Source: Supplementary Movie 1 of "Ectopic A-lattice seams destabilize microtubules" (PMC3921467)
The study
Natural microtubules are mostly B-lattice with one A-lattice seam. The authors use the fission yeast EB protein Mal3 during assembly to make microtubules with extra A-lattice seams, remove the Mal3, and compare their properties with ordinary ones. This is purified protein in flow cells; there are no cells.

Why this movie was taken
It is part of the kinesin clamp-release assay. Fluorescent pig brain tubulin microtubules, assembled with the slowly hydrolysable GTP analogue GMPCPP, were bound without ATP to a surface coated with rat kinesin-1, washed, then given buffer with ATP, which loosens the kinesin hold. Left (green border, A-rich): assembled with Mal3-N143. Right (red border, B): tubulin alone, single seam. White lines are Alexa-labelled microtubules (the caption says Alexa-480 for B, probably 488). The two were apparently recorded separately. Epifluorescence time-lapse, about 1 s per frame; clock in min:s, 00:00 to 03:29. Scale bar 10 µm.

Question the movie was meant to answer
What do the microtubules in each panel do over time in ATP buffer, and do the two kinds differ?

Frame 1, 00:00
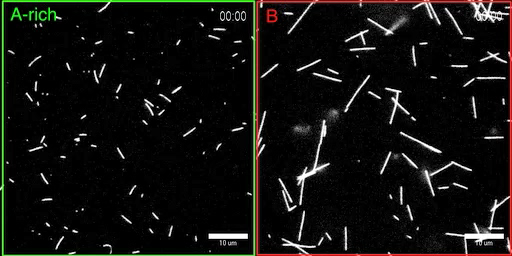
The system is a set of purified microtubules held on a lawn of kinesin-1. Each microtubule is a tube of αβ-tubulin protofilaments. In the B-lattice, neighbours pair α to α and β to β; at an A-lattice seam, α meets β, and extra seams may change how firmly the wall holds together. GMPCPP is hydrolysed so slowly that such microtubules normally resist depolymerisation. Without ATP, kinesin heads grip tubulin tightly and could brace the lattice. With ATP, each head cycles between binding and release, so anchored motors can slide microtubules along the surface. The assay therefore asks how each lattice behaves once that static grip loosens: it might glide, detach, shrink or break.

At 00:00 both populations are still polymer, mostly sharp and flat against the surface, as expected for kinesin-bound microtubules. A few B microtubules or clumps are blurred, so probably sit above the focal plane, loosely held. The A-rich microtubules are mostly only about 1–3 µm long, while many B ones reach 5–10 µm. That matters for comparison: shorter polymers engage fewer motors and have less tubulin to lose before vanishing. One still frame cannot show whether ATP has begun to act.

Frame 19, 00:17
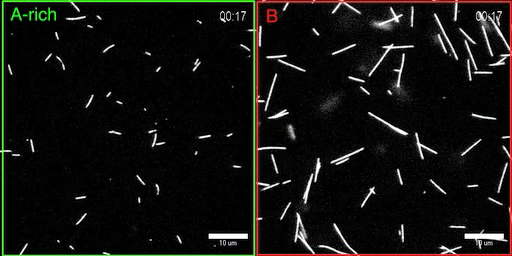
ATP has reached the motors: anchored kinesin-1 is now walking on both populations and sliding them along the surface. B microtubules cover about 0.55–0.6 µm per second and A-rich ones about 0.5, typical of kinesin-1. Since surface-held motors walk toward the plus end, each microtubule presumably glides minus end first. B paths are nearly straight, whereas many A-rich ones run in arcs; one of about 1.3 µm swings round most of a circle of 1 µm radius, so its wall is probably bent or incomplete.

Several A-rich lattices are already coming apart. Polymers of 2–3 µm shorten to specks within 5–10 seconds (about 0.2–0.3 µm per second) while still moving, so tubulin leaves polymers the motors hold. In three of them the leading end lags while the trailing end keeps near normal speed, so loss is mainly from the leading, presumably minus, end. Another, about 3.4 µm, bends sharply near its front and parts in two by 00:04; both pieces then dwindle. Specks and very short pieces also vanish, which could be simple release, and some microtubules glide out of view. Longer A-rich neighbours of 3–5 µm keep their length.

The traceable B microtubules keep their length. One lifts progressively out of focus from one end, probably because it lost its motor contacts, which is detachment rather than depolymerisation.

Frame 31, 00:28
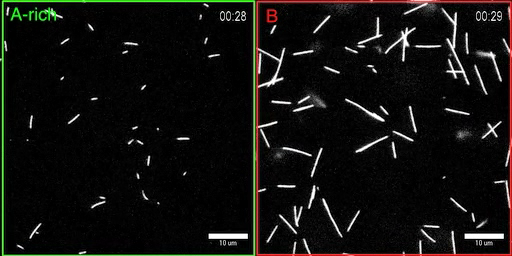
Kinesin keeps both populations gliding, while more A-rich microtubules lose polymer as they go, now including long ones. One curved A-rich microtubule holds about 4 µm until 00:20. A thin gap then shows in its front third, that front part is lost by 00:23, and the rest dwindles to a stub of roughly 1 µm by 00:28. This looks like the wall breaking part-way along, where subunits were probably already missing. Another of about 4 µm falls to roughly 2 µm by 00:28; its leading end keeps normal speed while its trailing end closes in at nearly 0.8 µm per second, so here tubulin leaves from the trailing, presumably plus, end. A shorter one, near 2.6 µm, loses tubulin from the leading end instead. Either end can therefore fail, and detachment would do none of this.

The response is uneven: several A-rich microtubules near 3–4 µm travel about 6 µm (roughly 0.5 µm per second) without clear shortening. Perhaps they carry fewer extra seams or defects. Others curve into hooks within 2–3 µm, which may indicate a damaged wall under motor force. The A-rich population thins further, partly because some glide out of view.

B microtubules move at a similar speed and keep their length. Brief blurred shapes are probably whole microtubules drifting above the surface, so loosened attachment alone does not shorten them.

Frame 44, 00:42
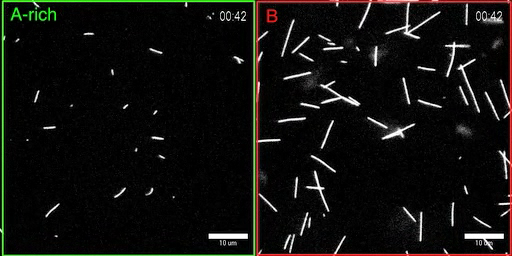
The lattice loss continues in one A-rich microtubule after another. One in mid-field shrinks from about 2.5 µm to a spot by 00:38 and is gone by 00:42; its leading end lags while its trailing end keeps about 0.5 µm per second. The one that had already lost half its length from the trailing end disappears by 00:35. Another glides on at about 0.45 µm per second while dwindling from roughly 1.5 µm to a speck. Release of a whole polymer would remove it at full length, so tubulin is probably leaving, though the final spot may simply drop off.

Two B microtubules of only about 1.5 µm keep gliding without clear shortening, which weakens the worry that shortness alone explains the loss. Most A-rich ones near 3–4 µm hold their length, so failure is uneven.

The hooked A-rich microtubule is not stalled: kinesin drives it round a circle of about 1.3 µm radius at roughly 0.5 µm per second, and its length stays near 2.4 µm. In other gliding assays, microtubules split into protofilament bundles moved in circles (PMC5522458), so it may have a partly opened or bent wall, yet it is not losing tubulin now.

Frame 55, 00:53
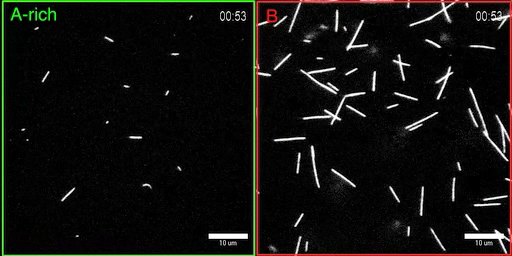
Lattice failure now takes three long A-rich microtubules at once. Kinesin propels a slightly bent one of about 3.8 µm while it shrinks to a speck by 00:51, and it is gone by 00:53. Two others fall steadily, from about 3 µm to under 1 µm and from 3.5 to 1.8 µm. In the first and third the leading end drops to about 0.15–0.3 µm per second while the trailing end keeps its normal 0.5; in the second the leading end keeps its speed and the trailing end closes in at about 0.7. Each polymer therefore seems to lose tubulin from one end only, but not always the same end. These losses, roughly 0.2–0.35 µm per second, approach the shrinkage rates of ordinary GDP microtubules in other work and far exceed normal GMPCPP turnover. The wall is probably coming apart.

Several A-rich neighbours, including one of about 4.5 µm, glide at about 0.5 µm per second with little change, so timing varies between individuals. The curled one keeps circling at constant length.

B microtubules largely keep their length, even one near 1.3 µm. One bends, swivels and then blurs, probably because its motors release it whole.

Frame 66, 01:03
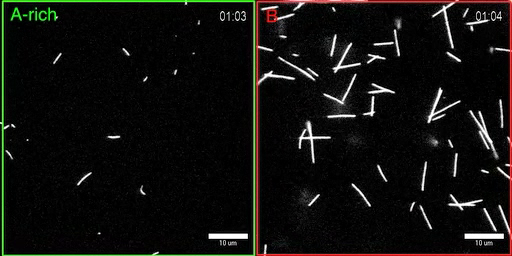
The A-rich lattice keeps coming apart, one microtubule at a time. The one left at about 1.8 µm shrinks to a speck by 00:56 (roughly 0.3 µm per second), and kinesin carries that remnant onward to 01:03. Another near 1.2 µm dwindles and is gone by 00:59. The persistent remnant shows that the motors still held the polymer while it lost tubulin. Others of about 3 µm glide at 0.55 µm per second with little loss. The longest, about 4.5 µm, has begun to bow, perhaps an early sign of a softening wall.

The curled A-rich microtubule goes on circling, completing about two-thirds of a turn in 10 seconds. On a radius near 1.3 µm that is roughly 0.5 µm per second, the speed of its straight neighbours, so whatever bends its wall still leaves a good kinesin track. It keeps its length, so curvature alone has not set off disassembly.

B microtubules, including short ones, keep their length. One blurs away, probably released whole. Another bends where it meets a crossing microtubule, so curvature alone does not prove damage.

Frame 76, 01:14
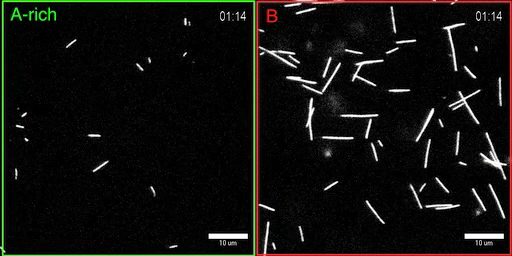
The losses in the A-rich population slow over these 11 seconds. Every A-rich microtubule of about 2–5 µm that I can follow glides on, at roughly 0.45–0.5 µm per second, with little shortening, and even two near 1.2 µm barely change. The gliding remnant seen at 01:03 lasts as a fading speck until about 01:14, so a tiny piece of lattice can hold its motors for more than ten seconds; another, slower-fading short piece is gone by 01:06. Lattice failure is therefore episodic in each polymer, perhaps because it begins only once a defect opens.

The longest A-rich microtubule, bowed at 01:03, is nearly straight again at its full 4.5 µm, so its bend was elastic and not the softening I suggested. The curled one goes round another half turn, then leaves the circle on a wider, shallower arc. It looks only about 10% dimmer than its straight neighbours, which is too small a difference to show missing protofilaments.

B microtubules keep their length, down to about 1.8 µm. Blurred ends of at least two return to focus, probably because more kinesins caught them, so lost contact can be reversible.

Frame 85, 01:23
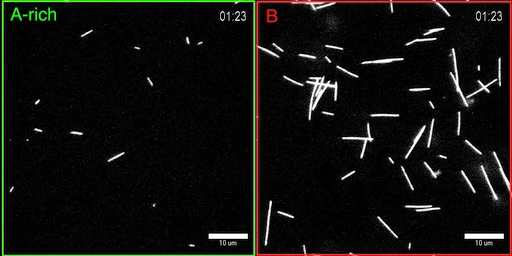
The A-rich lattice resumes failing, and this time the circling microtubule is the clearest casualty. It leaves its circle, holds about 2.3 µm until 01:18, then falls to a speck by 01:23 (near 0.3 µm per second) while kinesin still carries it along. Its leading end drops to about half speed while its trailing end keeps gliding at 0.5 µm per second, so tubulin leaves mainly from the leading end of a polymer that stays attached. It had circled for some 45 seconds without shortening, so a bent wall can stand for long before it opens. A second, slightly bent one shortens from about 2.3 to 1.4 µm. A piece near 1 µm glides past the immobile speck, the two appearing briefly as a pair, and then dwindles. Straight A-rich neighbours of 2–4.5 µm hold their length at about 0.5 µm per second, as do several near 1.2 µm.

B microtubules keep gliding without clear shortening. Two short ones blur after meeting crossing microtubules, one only at its leading part. The obstacle probably lifts them off their motors, a loss of contact rather than of tubulin. One of these was bent beforehand at constant length, so bending alone does not mark failure.

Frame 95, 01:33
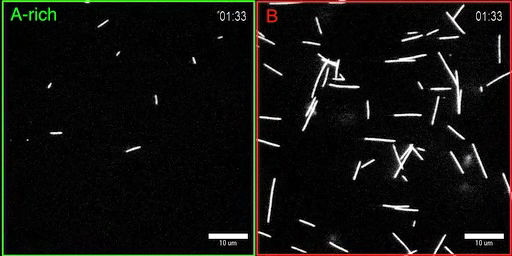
The A-rich lattice keeps failing piecemeal while kinesin still drives the polymers. One microtubule of about 1.8 µm dwindles to a speck by 01:28 and is gone by 01:30, losing roughly 0.3 µm per second as it glides. Two near 1.2 µm also become specks by 01:26 and vanish, though both were near the edge of view. The remnant of the curved microtubule disappears by 01:30, either fully disassembled or dropped by its last motors. The longest A-rich microtubule now measures nearer 4 µm than 4.5 and bows slightly, perhaps an early loss, although its last bow proved elastic. The other survivors, including three of about 1.2 µm, hold their length at up to 0.55 µm per second, so neither shortness nor curvature predicts which polymer fails.

One B microtubule of about 7.7 µm travels nearly 6 µm at constant length, and a short one passes a neighbour's end without loss. Another, lying across a longer microtubule, blurs away, probably released whole.

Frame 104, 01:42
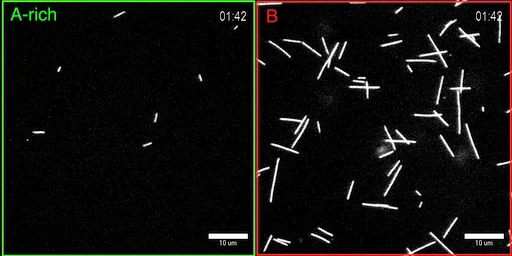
Lattice failure has reached the longest A-rich microtubule. It shortens progressively from about 3.7 to 2.4 µm (roughly 0.15 µm per second) while kinesin keeps it moving, so the slight loss suspected at 01:33 was probably real. Its trailing end advances at about 0.5 µm per second, like intact neighbours, but its leading end at only about 0.3–0.35. Tubulin therefore leaves mainly from the leading end, presumably the minus end, as in most of the earlier failures where the two ends could be compared. Another, near 1.2 µm, dwindles to a faint speck by 01:38 and is gone by 01:41. The remaining A-rich microtubules, from about 1.2 to 3 µm, glide at roughly 0.5 µm per second with little clear shortening.

B microtubules untangle from a crowded cluster and slide across one another at constant length. What resembled a hook in that cluster separates into two short, straight microtubules, so crossings and the forces there do not visibly break the B-lattice.

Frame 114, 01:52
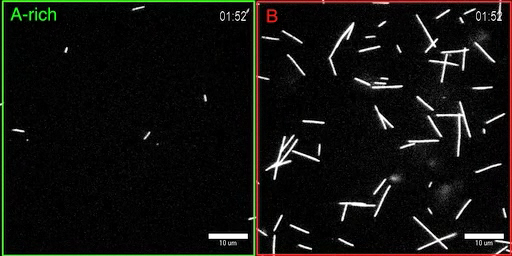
The A-rich lattice that was failing at 01:42 finishes coming apart on the surface. Already down to about 2.2 µm, it dwindles to a speck by 01:47–01:48 (near 0.3 µm per second). Its trailing end keeps gliding at about 0.5 µm per second while its leading end advances only about half as fast, so loss ran on from the same, presumably minus, end until almost nothing remained. The speck nearly stops after 01:49, perhaps because too little track remains for the motors. Five other A-rich microtubules of about 1.2–3 µm each travel roughly 5 µm without clear shortening, and two enter at the edges, so the remaining count also reflects traffic.

B microtubules keep their length. One pivots as it pushes against a neighbour, blurs and is gone by 01:52, probably released. Another's blurred leading part refocuses, and a drifting one sharpens for only about a second, as if kinesin caught it too weakly to hold it.

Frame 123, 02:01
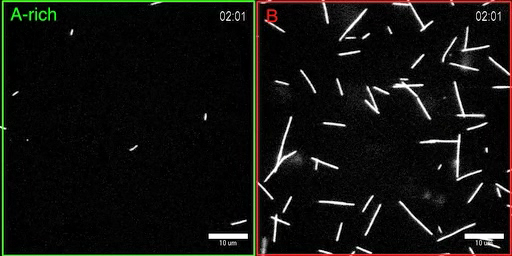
No new lattice failure is clear among the A-rich microtubules over these 9 seconds. Kinesin carries three of about 1.2–2.2 µm along at roughly 0.52 µm per second without visible shortening, even though the 2.2 µm one becomes slightly wavy. The field is now so sparse that this is probably a sample of survivors, perhaps with fewer seams or no defect yet opened. Two others leave the field while one of about 1.8 µm and one of about 4 µm glide in, so traffic still affects the count. The stalled remnant stays fixed until 01:55 and is gone by 01:57. Another speck never moves, so it has no effective motor-driven track.

Two B microtubules only about 1.1 µm long travel some 5 µm unchanged, further evidence that shortness alone does not cause loss. Neighbours that line up look like longer polymers, but this is overlap or end contact rather than growth. One leaves the crowded cluster by blurring, and a drifting one briefly sharpens, reorients and blurs again, so kinesin probably failed to hold it.

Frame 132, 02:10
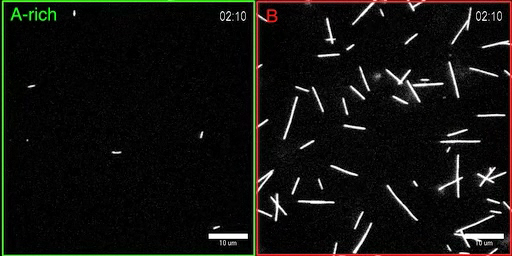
The A-rich lattice is failing again, in the microtubule that glided in at about 4 µm. Kinesin carries it on while it shortens steadily to about 1.6 µm, near 0.27 µm per second. Its leading end advances at about 0.5 µm per second, as in intact polymers, but its trailing end closes in at nearly 0.8. Here tubulin leaves mainly from the trailing, presumably plus, end, the opposite of the polymer lost at 01:47. Either end can fail, as in earlier losses, perhaps wherever a seam first opens.

Four other A-rich microtubules, about 1.2–2.3 µm, travel roughly 5 µm without clear loss. The wavy one straightens at constant length, so its bend was elastic.

B microtubules, including one of about 11 µm that slides across a neighbour, keep their length. An apparently kinked long polymer separates into two straight ones, so it was overlap or end contact, not breakage. A blurred shape beside them never settles, probably a polymer drifting without enough motor contacts.

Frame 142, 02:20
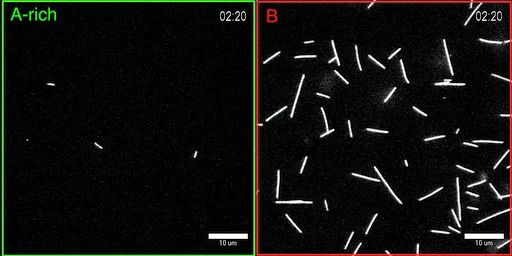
The A-rich microtubule already shortening at 02:10 finishes coming apart. Kinesin keeps it gliding at about 0.5 µm per second while it falls from roughly 1.6 µm to a speck by 02:17, near 0.2 µm per second, and it is gone by 02:18. So nearly all of a polymer that entered at about 4 µm was lost while the motors still held it; the final speck may have disassembled or simply been dropped.

Three other A-rich microtubules, about 1.5–2.4 µm, each travel roughly 5 µm without clear shortening, one while turning. A fourth just glides out of view. Failure, once begun, therefore tends to run on, while its onset still varies between polymers.

Kinesin drives the B microtubules slightly faster at constant length, from one near 1.3 µm to one of about 9 µm. One in a crossing pair blurs, then sharpens again by 02:15, probably because motors recaptured it. Another bends after a crossing and loses nothing visible, so the B-lattice tolerates these forces.

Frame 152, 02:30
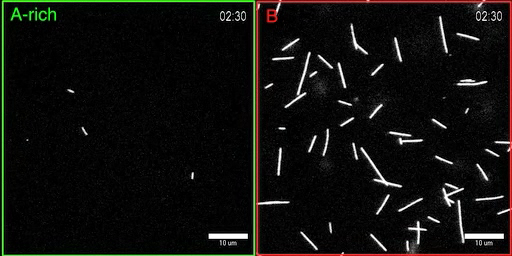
No A-rich lattice fails clearly over these 10 seconds. Kinesin drives the three remaining motile microtubules, about 1.5–2.3 µm long, some 5.2–5.5 µm each, roughly 0.53 µm per second. Any shortening is at most a few tenths of a micrometre, too close to optical blur to call. One turns and bends slightly without obvious loss. The immobile speck persists, still without an effective track. The survivors' stability again fits failure that starts at variable times, but three polymers are too few to suggest the population has stabilised.

B microtubules tolerate repeated contacts. One of about 11.5 µm and one of about 7 µm slide across each other at constant length, and one near 1.3 µm travels almost 6 µm unchanged. Bright blurs flare beside the trailing ends of two gliding microtubules around 02:23, then fade. Both keep their length, so these are probably drifting polymers that briefly touched down end-on without lasting capture by kinesin, not shed tubulin.

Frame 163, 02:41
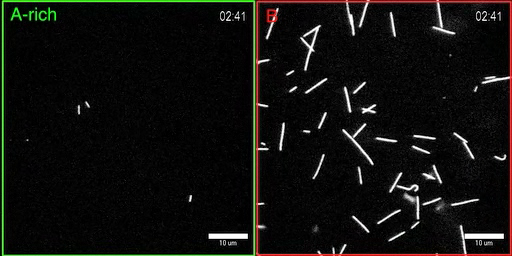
Kinesin now bends two B microtubules about as sharply as the curled A-rich one, without obvious loss of tubulin. The clearest, about 7 µm long, glides normally until its leading tip nearly stops at about 02:37. Its rear keeps advancing, so the front buckles and curls into a hook of roughly 1 µm radius by 02:41. The tip was probably caught on an inactive motor or other obstacle while the motors behind kept pushing. Another B microtubule, near the field edge, buckles similarly from about 02:34, turns back on itself and shows no clear shortening. Tight curvature therefore does not show that protofilaments are missing. The difference is how it arises: these B polymers were straight and bent only once the front was caught, whereas the curled A-rich one circled freely at full gliding speed.

A short B microtubule between two longer ones blurs and is gone by 02:37, probably released whole.

The three motile A-rich microtubules each glide about 5.5 µm at roughly 0.5 µm per second. One turns, but all keep their length within optical blur, so no new failure is clear.

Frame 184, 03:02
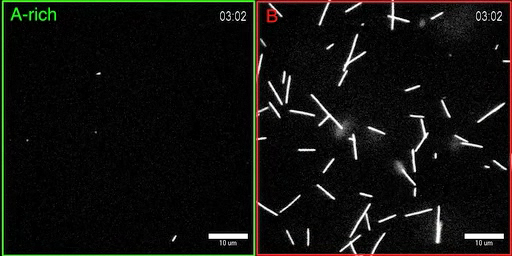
Failure has now reached even the A-rich survivors, so their stability at 02:30 was temporary. The one that turned at 02:41 keeps its length until about 02:46, then shrinks to a speck by 02:52, mainly from its leading end. Kinesin still carries the speck at about 0.4 µm per second, then it nearly stops by 03:02, probably with too little track left for the motors. A second holds near 2 µm until about 02:58, then shrinks to roughly 1 µm within 4 seconds, this time mainly from its trailing end. The third, near 1.6 µm, keeps its length.

The hooked B microtubule escapes, probably by breaking. Its curl unwinds by 02:59 and it glides away straight, but only about 5 µm long, against 7.1 µm before. A piece of about 2 µm, at first joined to its rear end, separates by 03:02 and stays where the hook had been. The two lengths add up to the original, and nothing lay on that spot before the tangle, though a separate polymer dropped there is not excluded. Severe bending at a caught tip can thus apparently snap even the B-lattice. The curl near the edge also straightens. Other B microtubules keep gliding without clear shortening.

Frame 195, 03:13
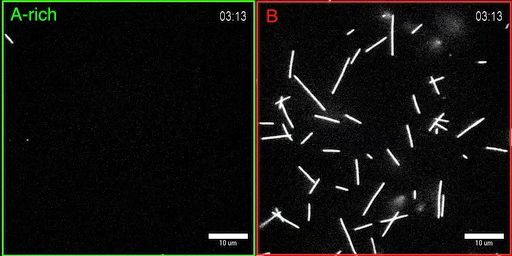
The A-rich lattice that was failing at 03:02 finishes its loss. The polymer already down to roughly 1 µm is gone by 03:04, and the stalled remnant by 03:06. Either could have fully disassembled or been dropped by its last motors. Kinesin carries the third survivor, near 1.6 µm, out of view at about 0.5 µm per second without clear shortening. That leaves only the immobile speck and a straight A-rich newcomer of about 2.5–3 µm gliding in, so some of these polymers stay intact past three minutes.

B microtubules keep their length in the same conditions: one of about 11.5 µm advances over 6 µm, and one near 1 µm nearly as far. Two apparent bends resolve into separate, overlapping polymers that glide apart. The stationary piece from 03:02 neither moves nor shortens from about 2 µm, while the polymer it probably broke from glides on at about 5 µm. If it did break, the newly exposed B-lattice ends do not start to disassemble. Blurs flickering at some B ends are probably drifting polymers failing to gain lasting kinesin contact.

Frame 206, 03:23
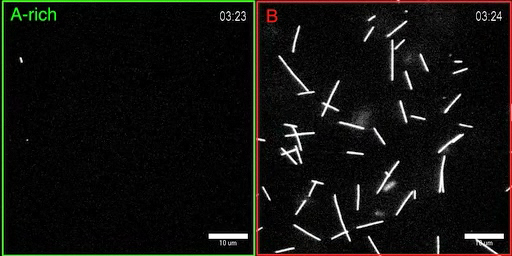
The A-rich newcomer is coming apart as well. At 03:13 I took it as a sign that some of these polymers stay intact past three minutes, but it had only not yet failed. Kinesin carries it onward while it shortens steadily from about 2.8 to 1.3 µm, near 0.15 µm per second. Its leading end advances at about 0.53 µm per second, the normal gliding speed, while its trailing end closes in at nearly 0.7. Tubulin therefore seems to leave mainly from the trailing, presumably plus, end, as in the polymer at 02:10. Only the immobile speck remains beside it.

B microtubules keep their length under the same drive. One of about 10 µm glides roughly 6 µm, and one near 1.1 µm runs about 6.5 µm onto a longer neighbour without visible loss to either. A short polymer in a crossing group blurs and fades, probably released whole. Another sharpens briefly near a crossing at 03:22, then blurs, as if too few motors caught it. The stationary piece still neither moves nor shrinks.

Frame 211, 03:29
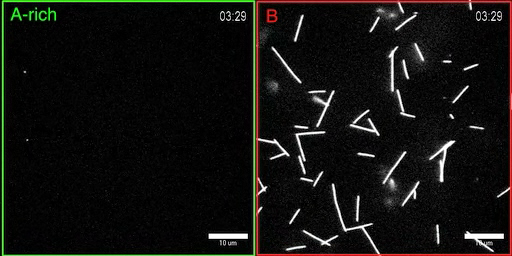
The last motile A-rich lattice is now almost gone: kinesin carries it on at roughly 0.5 µm per second while it shrinks from about 1.3 µm to a speck by 03:28. The trailing end again closes in faster than the leading end advances, though at this size optical blur limits that reading. With the immobile speck, it is all the A-rich polymer left in view. Across the movie, shortening while still gliding supports extra seams making the wall more prone to fail. Some A-rich microtubules simply glided away, and the frames cannot separate loss of kinesin bracing from motor force as the trigger.

B microtubules keep gliding and uncrossing without clear shortening. A drifting one lands on a neighbour by 03:27 and stays sharp through 03:29, so kinesin can recapture whole polymers. A short one lifts partly out of focus at a crossing. A piece near 1 µm appears behind another B microtubule of little-changed length, so it probably landed, though breakage is not excluded.

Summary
Surface-bound kinesin-1 grips microtubules tightly without ATP. With ATP its heads cycle, so the motors let go repeatedly and slide the polymers along. By 00:17 both populations glide at about 0.5–0.6 µm per second. Specks and very short A-rich pieces vanish early, which could be simple release. But from the first seconds other A-rich microtubules visibly shorten to specks while still gliding, mostly at 0.15–0.35 µm per second, so tubulin leaves polymers the motors still hold; at least two also part along their length (00:04, 00:23). Onset varies: many stay intact for a minute or more, then fail, including one that entered at about 4 µm (02:01–02:18) and the last newcomer (03:13–03:28). By 03:29 only two specks remain. B microtubules glide, cross, bend, blur off the surface and sometimes return, without end shortening, and remain abundant; one probably broke after a severe buckle. Extra A-lattice seams probably make the wall prone to come apart once kinesin's static hold loosens.

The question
In ATP buffer both kinds glide, but A-rich microtubules shorten and disappear while B ones persist. The movie shows this difference clearly: several dozen A-rich polymers at 00:00 fall to about a dozen, plus a few specks, at 01:03, three motile ones plus a speck at 02:30, and two specks at 03:29, beside a well-populated B field throughout. Shortening during gliding, seen in about 28 tracked A-rich polymers and in no B polymer away from the field edge, separates disassembly from exit or release, though some did leave view. The B behaviour is the expected one: in other work GMPCPP microtubules gliding on kinesin-1 kept their length, while GDP lattices fell apart (PMC7611741). Separate recording is not the explanation, since in the paper's mixed-chamber movie A-rich polymer also dwindles within about two minutes while B ones remain. The cause is answered only partly: A-rich polymers here started shorter, and there is no ATP-free control, so seam number, lost bracing and motor force cannot be separated.

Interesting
1. Loss runs from one end at a time, and either end can fail. Of about 28 shortening polymers, roughly 16 lost tubulin mainly from the leading, presumably minus, end and 9 from the trailing end, while the other end kept its gliding speed. Seams may open wherever a defect lies; pig brain GMPCPP microtubules elsewhere have variable seam numbers, with holes where these change (PMC9788831). I am fairly confident of both modes, less of the exact ratio. Polarity-marked microtubules and faster, higher-resolution imaging would test it.

2. Onset is delayed and variable, but failure then usually runs on. This could mean a rare opening step, or differing seam numbers. I am fairly confident of the pattern, but not of its cause. Survival times could be compared with seam counts from cryo-electron tomography, and at varied kinesin density or ATP.

3. A-rich microtubules glide on more curved paths than B ones, several times more on average; one circled for about 45 seconds (00:28–01:14) at constant length before failing. A B microtubule bent as tightly only when its tip was caught (02:37), and probably snapped: 7 µm became a 5 µm polymer and a stationary 2 µm piece, and neither then shrank. Extra seams may bend the wall and make its ends unstable, whereas broken B ends stay stable. The paths and lengths are clear; the break is likely but lay inside a tangle. Cutting both types with a laser, then watching the new ends, would test this.

